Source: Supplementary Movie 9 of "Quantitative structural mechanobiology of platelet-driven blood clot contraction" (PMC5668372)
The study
The authors make clots from platelet-rich plasma of healthy volunteers, triggered with calcium chloride and thrombin, and use time-lapse confocal microscopy and rheometry to follow platelets and the fibrin network over time.

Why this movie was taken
It is one of several 3D reconstructions of clots; this one is a perspective view of a region near the clot edge (other movies show other angles or the interior). No inhibitor is mentioned. The clot was probably on Triton X-100-coated glass, which prevents fibrin attachment, but the movie description does not say so. Green: platelets (calcein). Red: fibrin (Alexa Fluor 594-labelled fibrinogen). Yellow: overlap of both. Single panel; the white outline is the imaged volume, from z-stacks about 35 µm thick with 0.8 µm steps. Scale bar 10 µm. The printed clock runs from 0:00:00 to 0:22:47, about 1 min per frame over 23 frames; the clock's zero is not defined.

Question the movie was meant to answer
How do the positions and distribution of platelets and fibrin near the clot edge change over time, if at all?

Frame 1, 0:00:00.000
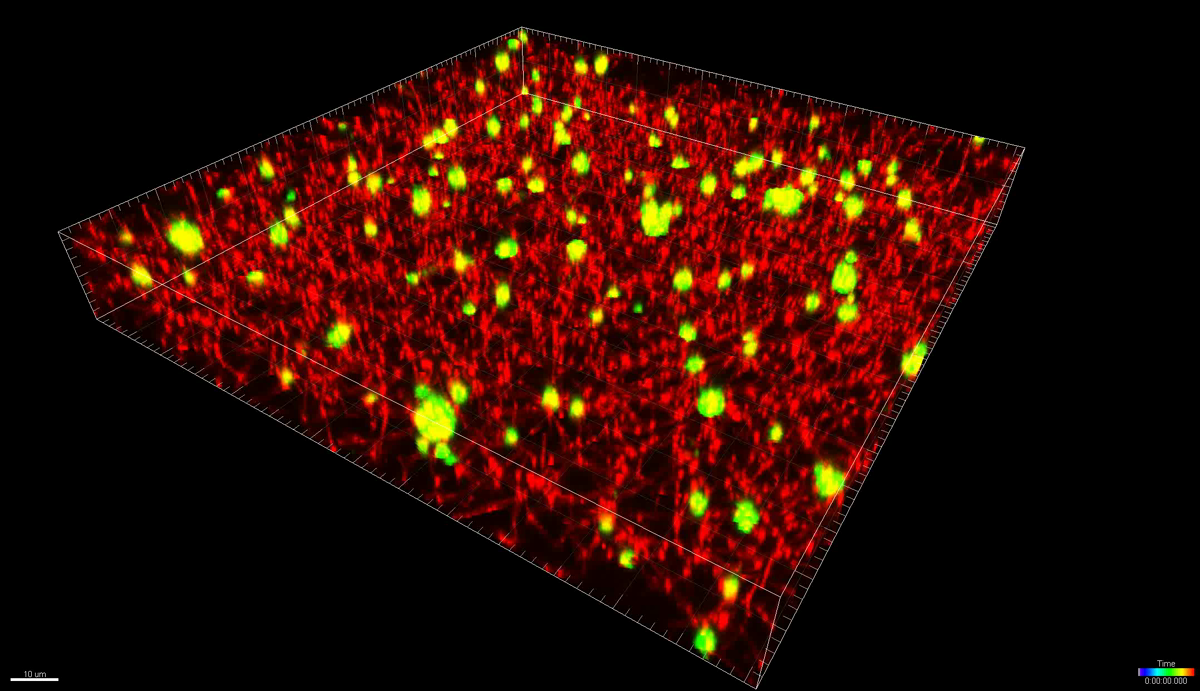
This is a young clot of two coupled parts: platelets, whose calcein marks intact, esterase-active cells, and the fibrin mesh they sit in. Thrombin cleaves fibrinogen into fibrin monomers that assemble into branching fibres, and it also activates the platelets through their PAR receptors. In other work, activated platelets bind fibrin through integrin αIIbβ3, extend filopodia and pull fibres inward with actomyosin, so that many tiny contractions shrink and stiffen the whole clot. A clot's edge is mechanically special, because a platelet there has network to pull on one side and little resistance on the other. The experiment asks whether that asymmetry redistributes cells and fibres.

At clock zero the gel has already formed: fibrin fills nearly the whole volume as a fairly even mesh, thinner toward the near margin, where single fibres can be picked out. Most platelets are still dispersed as single cells or small groups, with a few larger aggregates several times a platelet's width. Fibrin signal overlaps most platelets, which fits fibrin(ogen) bound to or gathered around them, although axial blur and projection exaggerate the overlap. Without dense fibrin between clusters, large-scale contraction has probably barely begun; one frame cannot show whether tension is already building.

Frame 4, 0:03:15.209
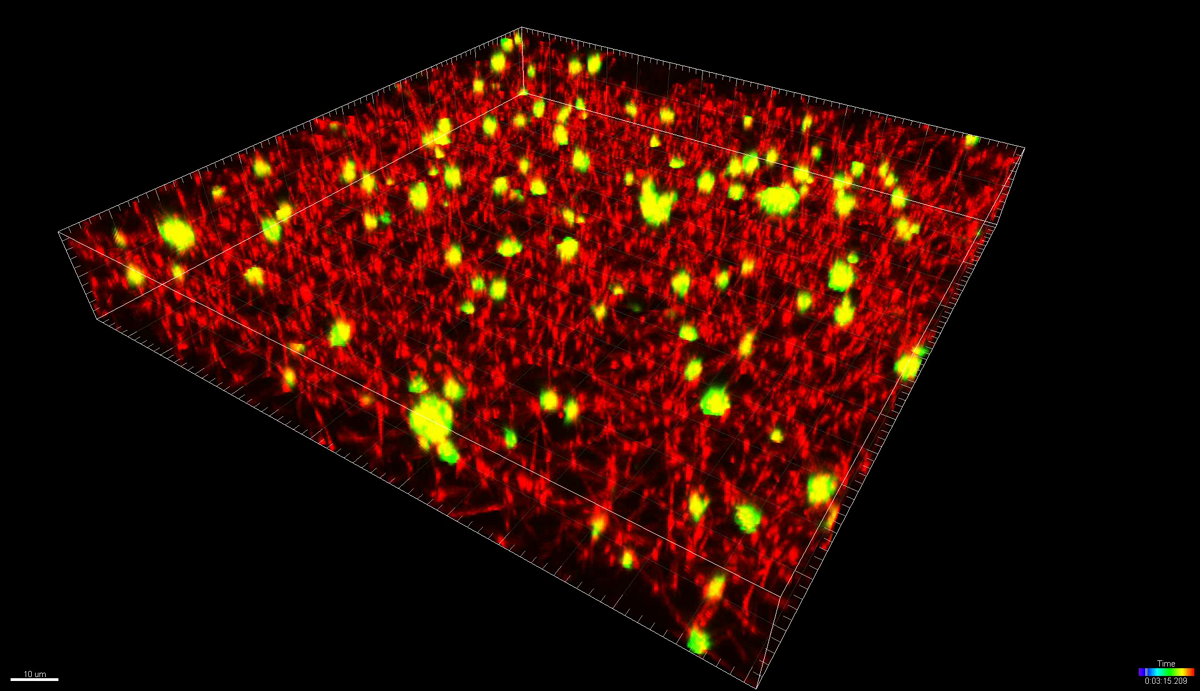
The platelets have begun working on the network, locally and across the gel. Fibrin signal now covers more of many single platelets and aggregates, including the large one near the front margin, whose outline has also become somewhat smoother. Platelets are probably reeling fibres onto their surfaces, although continued fibrin binding or overlap in projection could add to this signal. One closely paired set of platelets has become a single elongated body, which suggests they are being drawn together.

The gel is also shearing gently. Platelets high in the volume all shift about 1.5 µm away from the right margin, roughly half of it in the first minute. Those near the lower face hardly move, and those between shift by intermediate amounts. Rigid drift would carry every layer equally, so the lowest layer is probably held, perhaps by the glass, while platelet tension draws the rest sideways. That would be inward if the clot's edge lies beyond the right margin. One small platelet in the middle dims almost completely, perhaps through calcein loss or movement out of the volume. Fibrin still spans the gaps between clusters, so the load-bearing mesh remains largely intact.

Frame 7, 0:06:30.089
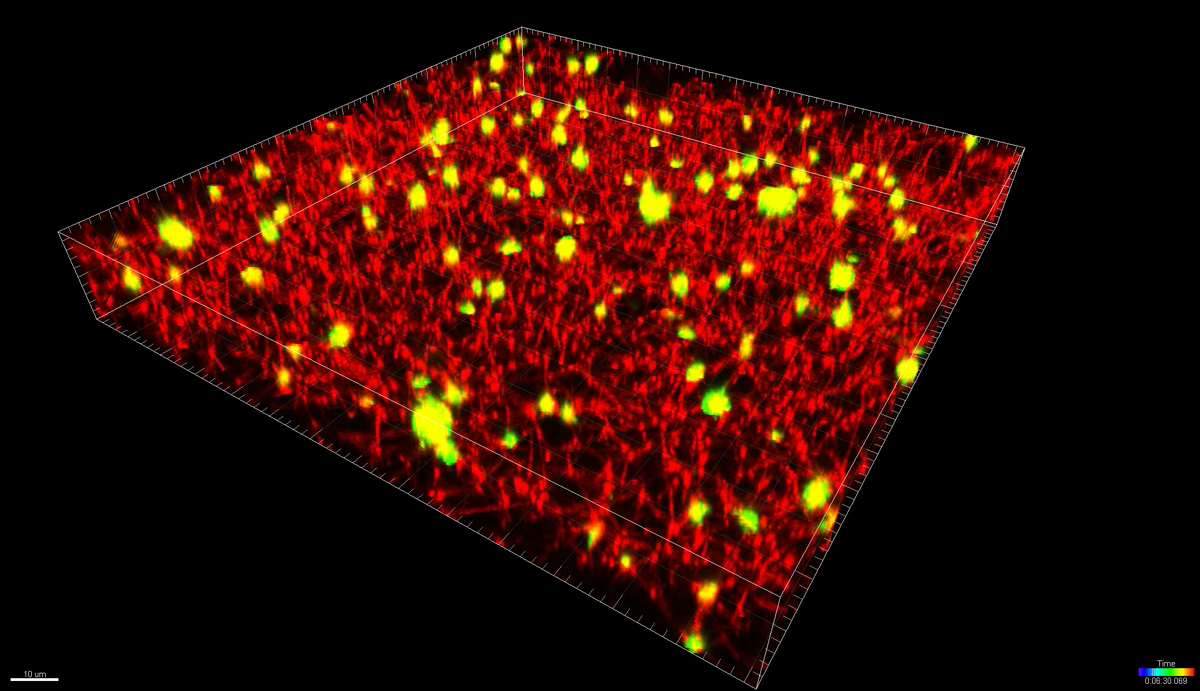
The platelets are still contracting locally, now mostly by compacting within aggregates. The forked aggregate deeper in the field draws in its arms and fills its notch, so its outline shrinks by about a tenth. Fibrin signal covers more of it and of the large front aggregate, which fits platelets hauling fibres onto themselves with actomyosin, though axial blur could contribute. Toward the left, a small, loose platelet with little fibrin overlap jumps about 4 µm within a minute and then stays still, as if the mesh had caught it. It lines up with a neighbour from this angle but lies more than 10 µm away, so the two have not joined.

Fibrin between the clusters brightens by nearly a tenth and looks more clearly stranded, probably from continued assembly, or from bundling and alignment under tension. Small fibrin-poor gaps stand out beside the front aggregate and a nearby pair, possibly where fibres were pulled away.

The shear continues more slowly. Upper platelets move another 0.5 µm or so away from the right margin and sink by about 0.3 µm, while the lowest layer stays put. The connected mesh probably still resists bulk shrinkage.

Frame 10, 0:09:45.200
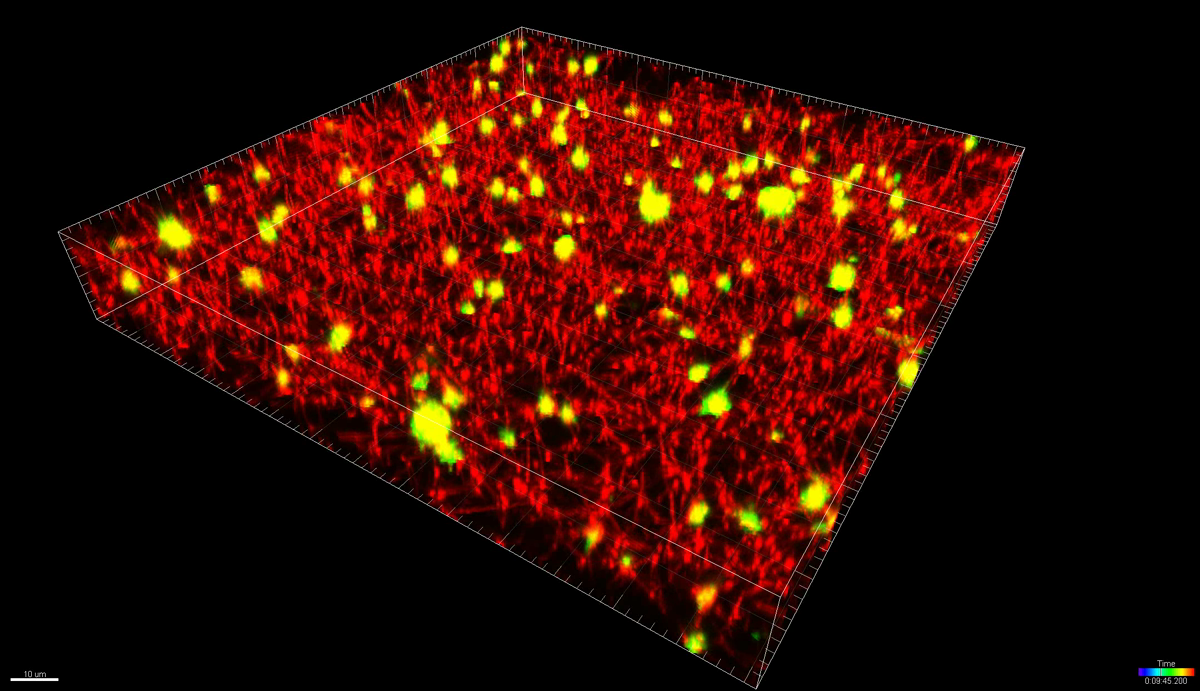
The platelets keep gripping and tightening the mesh locally, but the pace has slowed and most hold position, so the connected fibrin is still carrying their pull without giving way. The clearest activity is in the aggregate right of centre, which lies at the lower face. A calcein-filled spike on its inner side lengthens early in the interval and then persists, pointing along a fibrin-poor gap toward a neighbour. It is probably a filopodium-like extension or a stretched part of the cell under tension. The small platelet beside this aggregate broadens and edges toward it by less than a micrometre.

Toward the right margin, one platelet at mid-depth progressively loses nearly half of its calcein signal while a fibrin-positive spot remains in its place. It is therefore probably losing dye, perhaps because its membrane has become leaky, rather than leaving the volume; bleaching would have dimmed its neighbours too. Fibrin-overlapping bodies appear nearby at the upper face, one as a flat strip, and are probably platelets only partly inside the imaged volume.

The upper gel creeps only about 0.3 µm sideways and down in over three minutes, and the fibrin gaps barely enlarge. Shear has almost paused, and edge retraction is not yet visible.

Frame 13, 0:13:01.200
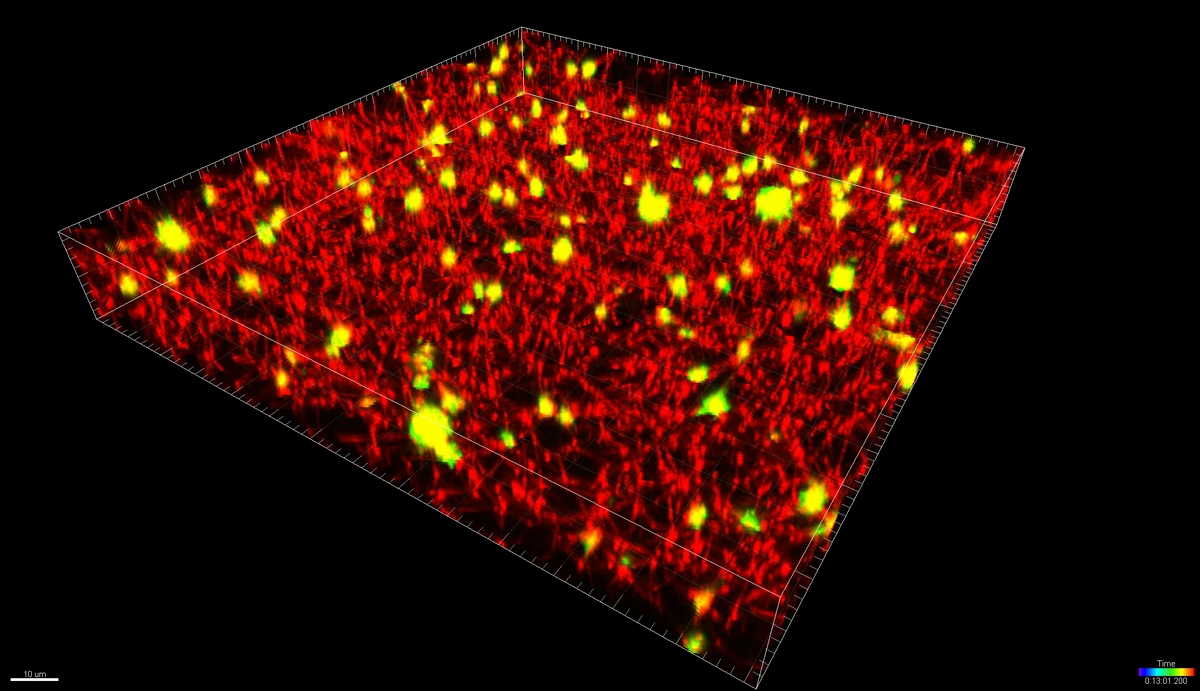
The platelets still hold the mesh under what is probably sustained tension, and the gel begins to settle. The aggregate right of centre keeps its spike, and its body becomes more angular, drawing out a second corner on the opposite side. This suggests it is pulling on fibres at several anchor points. Nearby, a small, irregular platelet becomes rounder and fuller, while the pair beside the fibrin-poor gap keeps its spacing.

Just behind the large front aggregate, a faint, granular patch of calcein and fibrin builds up step by step at the upper face. The flat strip near the right margin, also at the upper face, thickens and brightens. Both are probably platelets carried down into the imaged volume from above.

Platelets high in the volume sink about 0.8 µm and shift about 0.5 µm away from the right margin, while those near the lower face hardly move in either direction. Focus drift could add to the sinking but would not by itself make it grow with height, so the gel is probably compacting toward its held lower layer while it shears. This is slow deformation rather than rigid drift, and still not a retreating edge.

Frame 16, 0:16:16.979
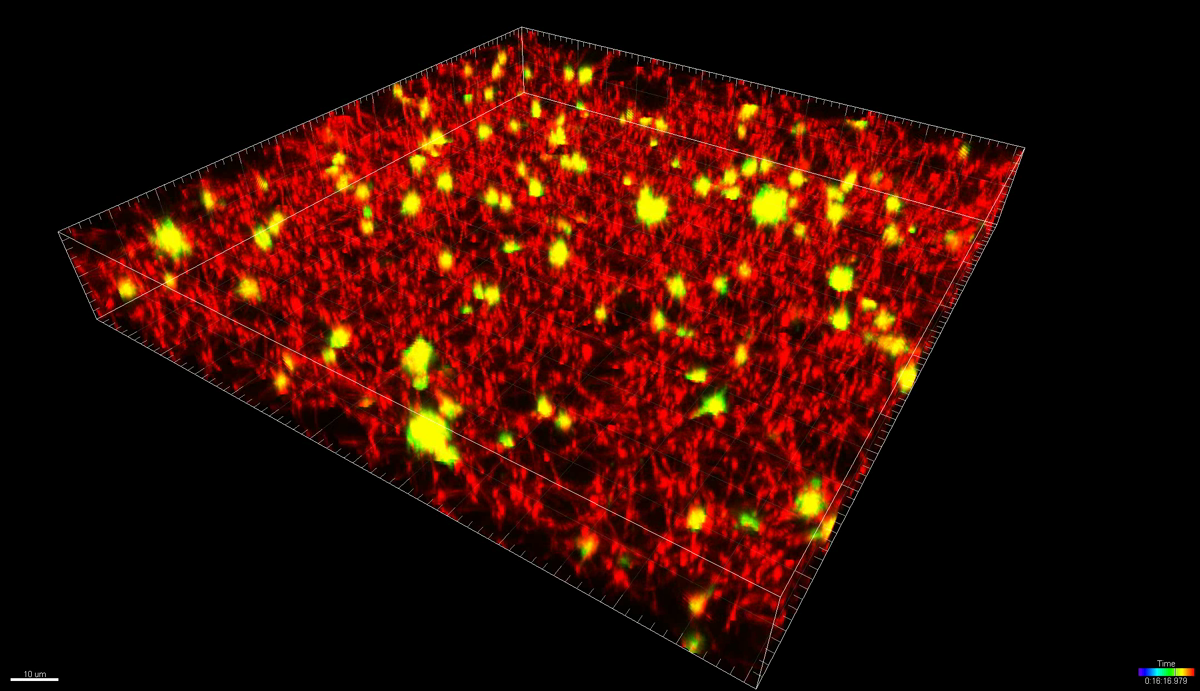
The gel keeps compacting downward and creeping sideways, while the platelets at its lower face hold their places. Platelets high in the volume sink about 1.4 µm and shift about 1 µm away from the right margin, roughly twice as far as in the preceding interval. The lowest layer moves by little more than a tenth of a micrometre. The granular patch behind the large front aggregate fills in over about two minutes and now shows as a solid, multi-platelet body at the upper face, with strong calcein and fibrin overlap. None of the visible neighbours moved in to form it, so it is probably an existing aggregate carried down into the volume.

Platelets also appear beside the flat strip near the right margin and along the far margin, as expected if more gel enters from above. Focus drift may add to the sinking, but not to its increase with height or to the sideways shear.

The spiked aggregate at the lower face keeps its angular shape, although its calcein-positive area falls by about 15%, perhaps as dye is lost or part of it drops below the volume. The pair beside the fibrin-poor gap keeps its spacing. Tension probably persists, carried by the intact network and its lower attachment. A dark, fibrin-poor patch appears at the far margin. A retreating edge is still not visible.

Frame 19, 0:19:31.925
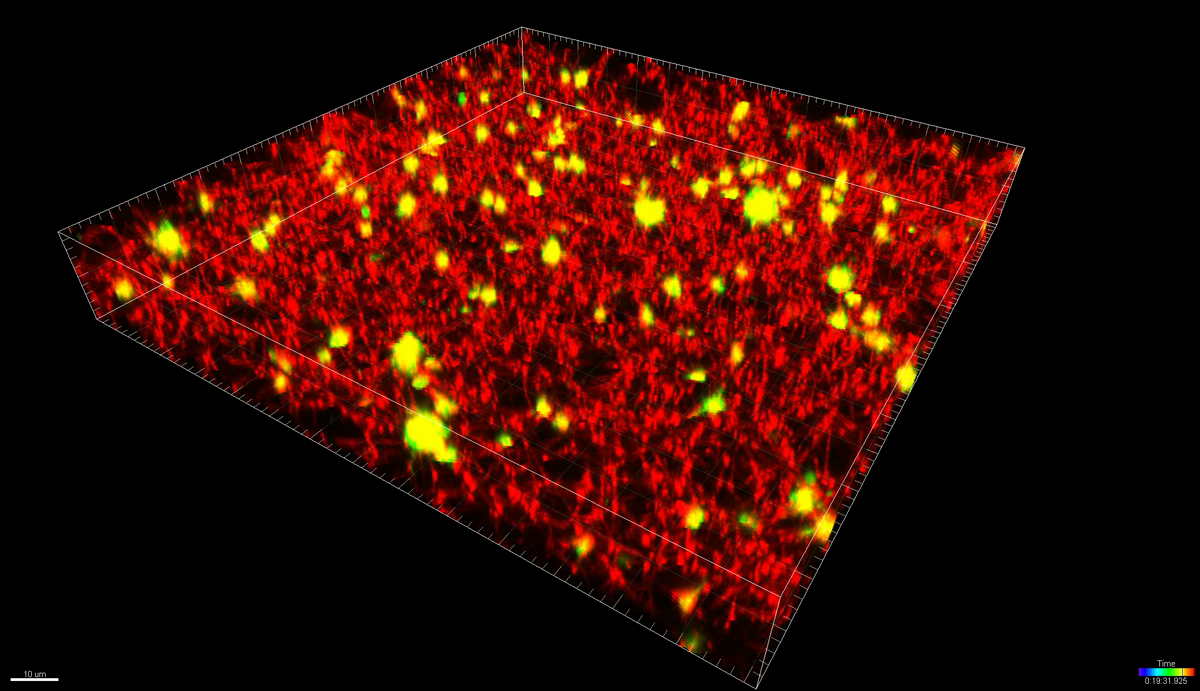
The gel is now shearing faster, with its upper layers sliding inward over a nearly fixed lower layer. Platelets high in the volume move about 2 µm away from the right margin, half of it in the last minute, and sink by nearly another micrometre. Those near the lower face move only about 0.2 µm. A group of small platelets near the right margin, including the former flat strip, belongs to the upper layers and moves 2–3 µm. The two larger bodies they seem to approach lie near the lower face, more than 15 µm below, so the foremost small platelet comes between them only from this angle and the cells are not reeling each other in.

The same depth rule holds elsewhere. The body behind the large front aggregate, high in the volume, moves about 2 µm, while the spiked aggregate at the lower face stays put. Platelet tension is probably drawing in the whole gel, with a lower attachment, perhaps to the glass, holding it back.

A platelet cut by the right margin comes further into view, and fibrin signal rises at the far right corner, as if gel were being drawn in from outside. This may be early retraction, but the clot boundary has not come into view, and the mesh remains largely continuous.

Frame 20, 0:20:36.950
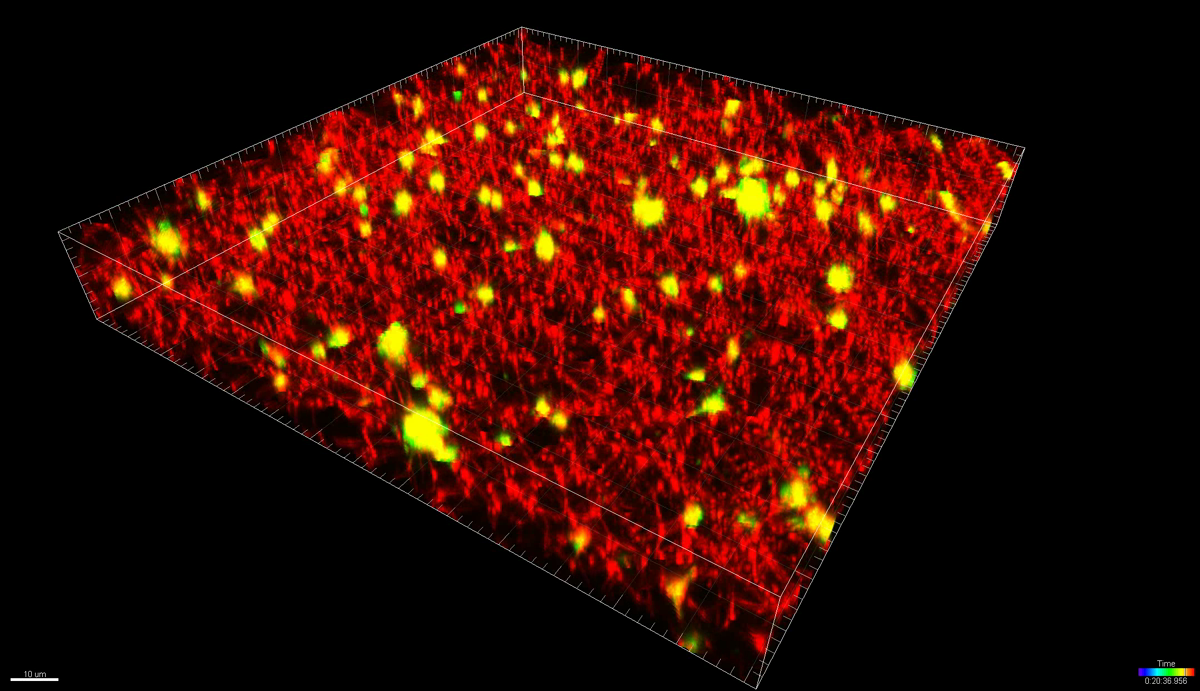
The gel is now shearing quickly, with some upper platelets carried several micrometres inward from the right margin in about a minute while those at the lower face stay anchored. One mid-field platelet high in the volume moves about 4 µm past neighbours that barely shift. The large aggregate in the far-right part, also high up, moves 2–3 µm, whereas the formerly forked aggregate, low in the gel, moves less than half a micrometre and the spiked one at the lower face holds position. Upper platelets nearest the right margin move more than twice as far as those toward the left, so the pull is transmitted inward unevenly and the gel is probably being squeezed laterally as well as sheared.

The upper layers have stopped sinking and rise slightly. The small platelets seen in front of two larger bodies near the right margin disappear. They lay close to the upper face and probably left through it, while the larger bodies at the lower face keep their spacing.

More of the platelet cut by the right margin enters, and several platelets appear at the far right corner, as though gel is being drawn in from outside. This makes retraction more likely, though the clot boundary remains out of view. Fibrin still spans the field, so the mesh deforms without obvious collapse.

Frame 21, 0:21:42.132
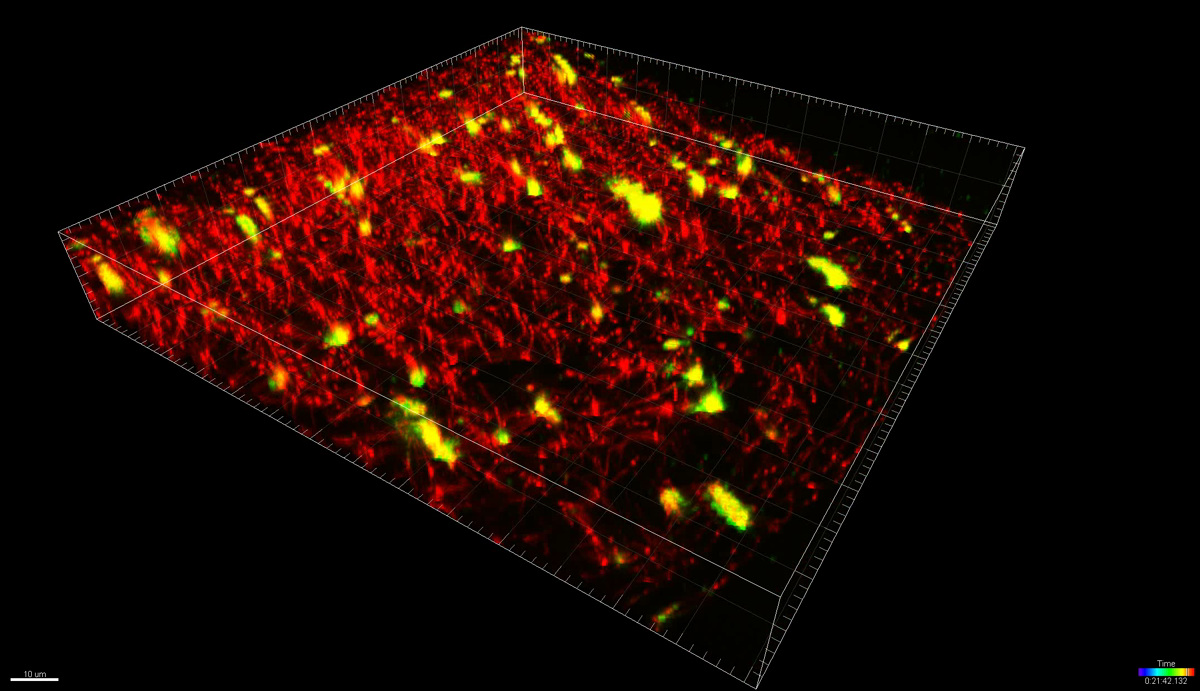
The clot edge now retracts abruptly. Within about a minute, gel withdraws from the right side, leaving a nearly fibrin-free space above and along the far-right margin and a sparse front-right corner. The edge has evidently swept into the volume, which strongly supports inward retraction. Minutes of platelet pulling probably built tension until an anchorage to the glass or surrounding gel gave way. Fibrin digestion or bleaching would not explain platelets being displaced too.

The remaining gel appears as a wedge: it nearly reaches the right margin at the lower face but stops more than 100 µm further inward at the upper face. Much of this slope is probably motion during the z-scan. One small platelet shows up as a row of separate spots about 2 µm apart, and larger aggregates have their bases in place and their tops trailing inward, as if each higher slice caught them further along. The edge therefore probably crossed most of the field while a single stack was being taken, at a micrometre or more per second. The elongated shapes are not evidence of stretched cells.

The spiked aggregate and the nearby close pair are still at their old positions at the lower face. They may still be anchored, or may simply have been scanned before the gel tore past. Fibrin remains densest on the left without clearly brightening, so some gel probably left the volume. Dim calcein-positive specks are scattered through the emptied space.

